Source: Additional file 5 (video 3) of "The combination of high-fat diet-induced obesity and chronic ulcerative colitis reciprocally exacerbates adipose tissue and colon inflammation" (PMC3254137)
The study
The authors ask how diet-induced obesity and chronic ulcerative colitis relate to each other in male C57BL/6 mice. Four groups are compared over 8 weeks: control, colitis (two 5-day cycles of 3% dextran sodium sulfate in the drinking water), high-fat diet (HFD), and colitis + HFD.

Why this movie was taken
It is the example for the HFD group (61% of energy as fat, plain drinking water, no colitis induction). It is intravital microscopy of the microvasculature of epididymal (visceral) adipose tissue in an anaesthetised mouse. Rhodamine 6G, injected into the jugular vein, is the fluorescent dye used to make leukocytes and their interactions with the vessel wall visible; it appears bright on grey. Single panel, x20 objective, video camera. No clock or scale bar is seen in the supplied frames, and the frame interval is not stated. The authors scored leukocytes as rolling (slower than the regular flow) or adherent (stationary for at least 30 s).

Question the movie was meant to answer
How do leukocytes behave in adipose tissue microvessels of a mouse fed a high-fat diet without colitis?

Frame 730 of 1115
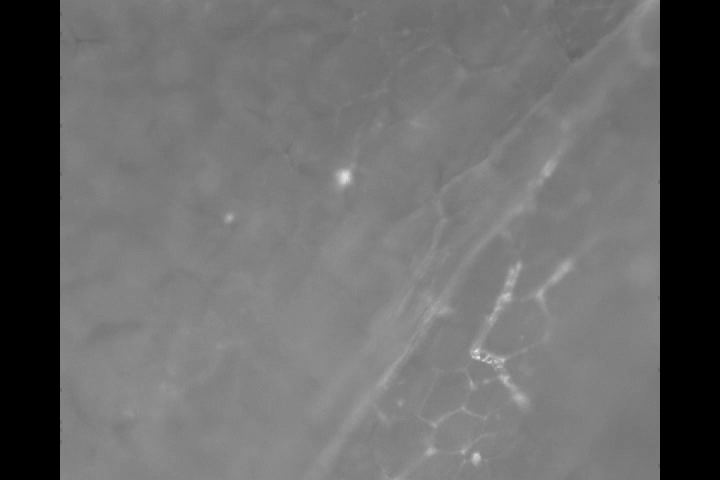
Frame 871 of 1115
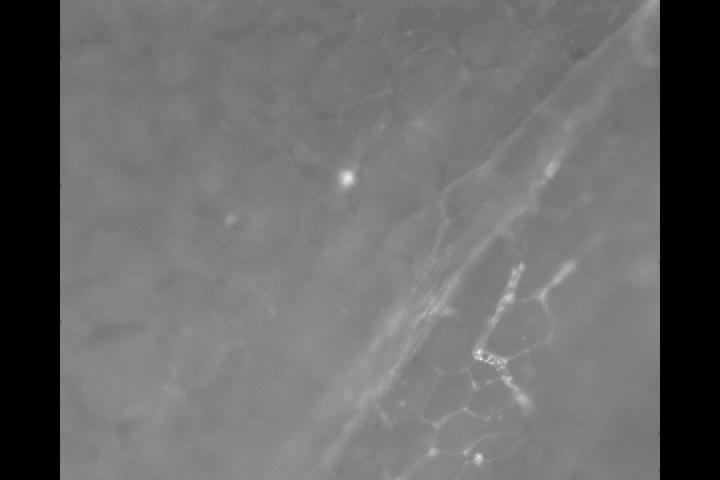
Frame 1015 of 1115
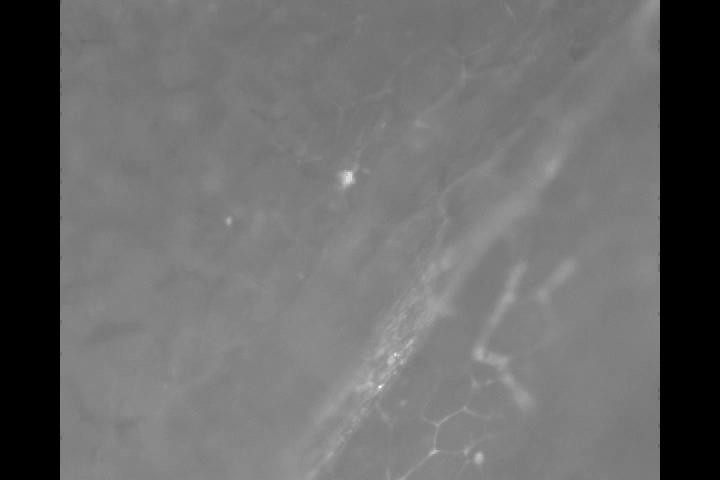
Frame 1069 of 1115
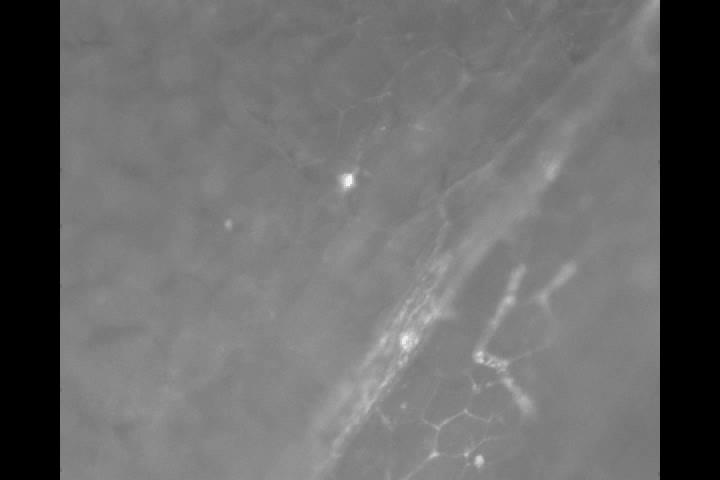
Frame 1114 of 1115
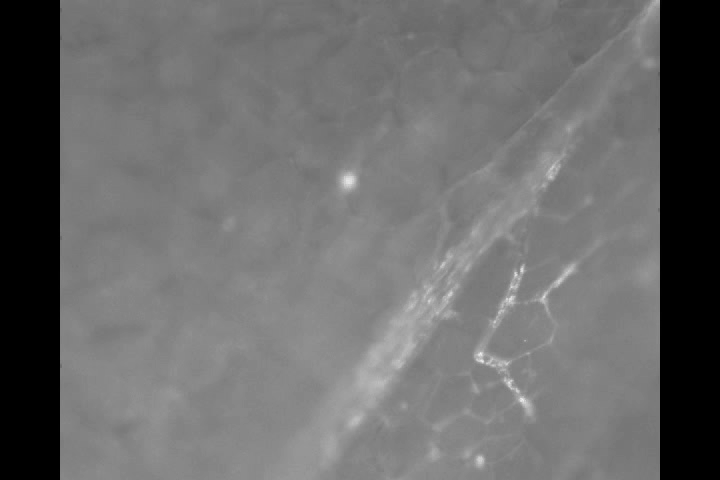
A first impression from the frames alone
Moving blood pattern changes from long streaks to a dense mesh of short grains at comparable focus. Seen: near 668-764 the space between the borders holds smooth lengthwise lines. By 955, 986 and 1114 it holds short, crowded grains, although the banded microvessel beside it is sharply focused in both periods. The grains rearrange from image to image. The blurred-microvessel frames show the same contrast: strands at 145 and 509, grains at 1015. Focus alone is therefore a weak explanation. Inference: blood may be slowing, since motion streaks shorten as flow slows, or more labelled platelets may be entering the plane. Lower shear would itself favour leukocyte-wall contact, so leukocyte counts could depend on when in the recording they are made.

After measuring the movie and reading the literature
Fat-tissue vessel fills with bright grains mid-recording
Part-way through one recording, a single large vessel in a fat-fed mouse's fat tissue brightens about five-fold and its streaky blood pattern turns into short bright grains, but whether the blood slowed down is not proven.

What could not be tested comes first. Speed in the large vessel gave no usable measurement: its pattern decorrelates between independent images and no displacement peak is convincing, although the test detects imposed shifts. No other movie has a comparable vessel (0 of 3 testable). Dye timing and blood pressure are unreported in the passages read. Cause, and any link to diet, are therefore untested.

What is seen concerns one vessel in one mouse fed a high-fat diet, its blood cells stained with rhodamine 6G. The first reader saw long streaks become short crowded grains. That is real. The texture's half-width along the vessel falls from 9.5 px (32 images, frames 446-640) to 5.7 px (17 images, after 1000) and does not shrink across it. It survives matching on the focus of the neighbouring microvessel. Faint compressed copies of the late grains still measure short, so poor contrast did not create the early streaks. One caution: defocused early windows also gave short values (5.7-6.7 px), though at low contrast.

The larger change was not in the first report. Lumen brightness above tissue rises about 5.5-fold and bright objects rise from roughly 1.4 to 19 per image, while adherent cell, microvessel and background stay flat. The brightening is almost confined to this vessel; texture departs from baseline near frame 730.

Did blood slow? A thin neighbouring capillary offers weak evidence. Six of nine tracks before frame 700 exceed 0.8 px per frame, against none of four later. The threshold was chosen afterwards. One late cell stalled while another still moved, an earlier cell slowed where a later one stopped, and control lines also gave slow false tracks. Individual cells sticking would look the same.

Slowing alone does not explain the movie, because motion blur conserves average brightness. More fluorescent material must have come into view. Two accounts are equally likely (0.35 each): labelled platelets and leukocytes accumulating in sluggish flow, or a dye top-up, a documented practice in which stained plasma between unlabelled red cells could look like a mesh. Depth change remains possible (0.15). The nearest work I opened describes deliberate photochemical injury, with platelet build-up and flow cessation (PMC6828708); no fixed thrombus is seen here.

Figure 9 and both supplementary tables report group averages only. The modest lesson is that visible cell load drifted strongly within this recording. The injection log, or a repeat with a separate plasma label and line-scan velocity, would decide.

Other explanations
1. Dye top-up or late arrival of rhodamine 6G (0.35, equal to the leading account). For: mean, 10th percentile and particles rise together; a mesh could be unlabelled red cells in stained plasma; repeated rhodamine injection before measurement is documented (PMC3610295). Against: banded microvessel, tissue and adherent cell do not brighten; brightening is almost confined to one vessel, though stalled capillaries would receive no dye. Dye alone does not shorten streaks.
2. Focus or depth (0.15). For: focus wanders throughout and defocused early windows also gave short half-widths, 5.7-6.7 px. Against: focus-matched periods differ in length, contrast and brightness; earlier visits to the same planes show no bright grains. Movement of the vessel relative to the microvessel is not excluded.
3. Flow slowing only (0.05). For: shorter objects; late capillary tracks slower, 0 of 4 against 6 of 9 above 0.8 px/frame. Against: cannot raise mean brightness.
4. Light/dye-induced or other thrombus formation (about 0.1, inside the leading account). For: mercury-lamp illumination of rhodamine, large bright bodies late. Against: no fixed growing body; pattern changes completely between independent images.
5. Gain, saturation, compression, splice: rejected. References flat; first-image maximum 228 (later maxima not printed); JPEG control goes the wrong way; onset gradual.

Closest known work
Nearest opened: PMC6828708 (opened by passages): photochemical injury in cremaster venules; platelets adhere and aggregate until flow ceases. Same: light plus dye, labelled cells building up, flow falling. Differs: deliberate injury, adherent thrombi, other tissue. Left as new here: only the description of an undeliberate streak-to-grain change with brightening in one fat-tissue vessel; mechanism untested.
PMC6687438 (opened by passages): light/dye thrombosis and flow cessation in brain vessels; rhodamine 6G leukocytes; deliberate, other tissue.
PMC3610295 (opened by passages): repeated rhodamine 6G injections before each measurement; supports the dye rival; no streak-to-grain change in the passages read.
PMC3074458 (opened by passages): limits observation time to minimise cardiodepressive effects of anaesthesia, a known reason for flow to drift.
PMC4732655 (opened by passages): rhodamine 6G leukocytes in femoral artery of high-fat high-fructose mice; passages read do not address flow change during recording.
PMC3254137 (source, opened): pooled leukocyte counts only.
Earlier intravital work on leukocytes and platelets in obese visceral fat is a lead from memory; a title search did not return it, so it is untested.

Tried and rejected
Lag cross-correlation for large-vessel velocity: no usable peak, though synthetic shifts are recovered. The zero-lag peak in a check came from duplicated images and was discarded. Whole-image registration locked onto the black borders and was replaced. Low contrast/JPEG as the cause of early streaks: rejected. Global gain change: rejected. Other movies: unsuitable. Capillary speed: kept only as suggestive, because of 4 late tracks, a post hoc threshold and a tracker that also produces slow false tracks on control lines. Leukocytes were not counted, because late bright bodies overlap the grains.

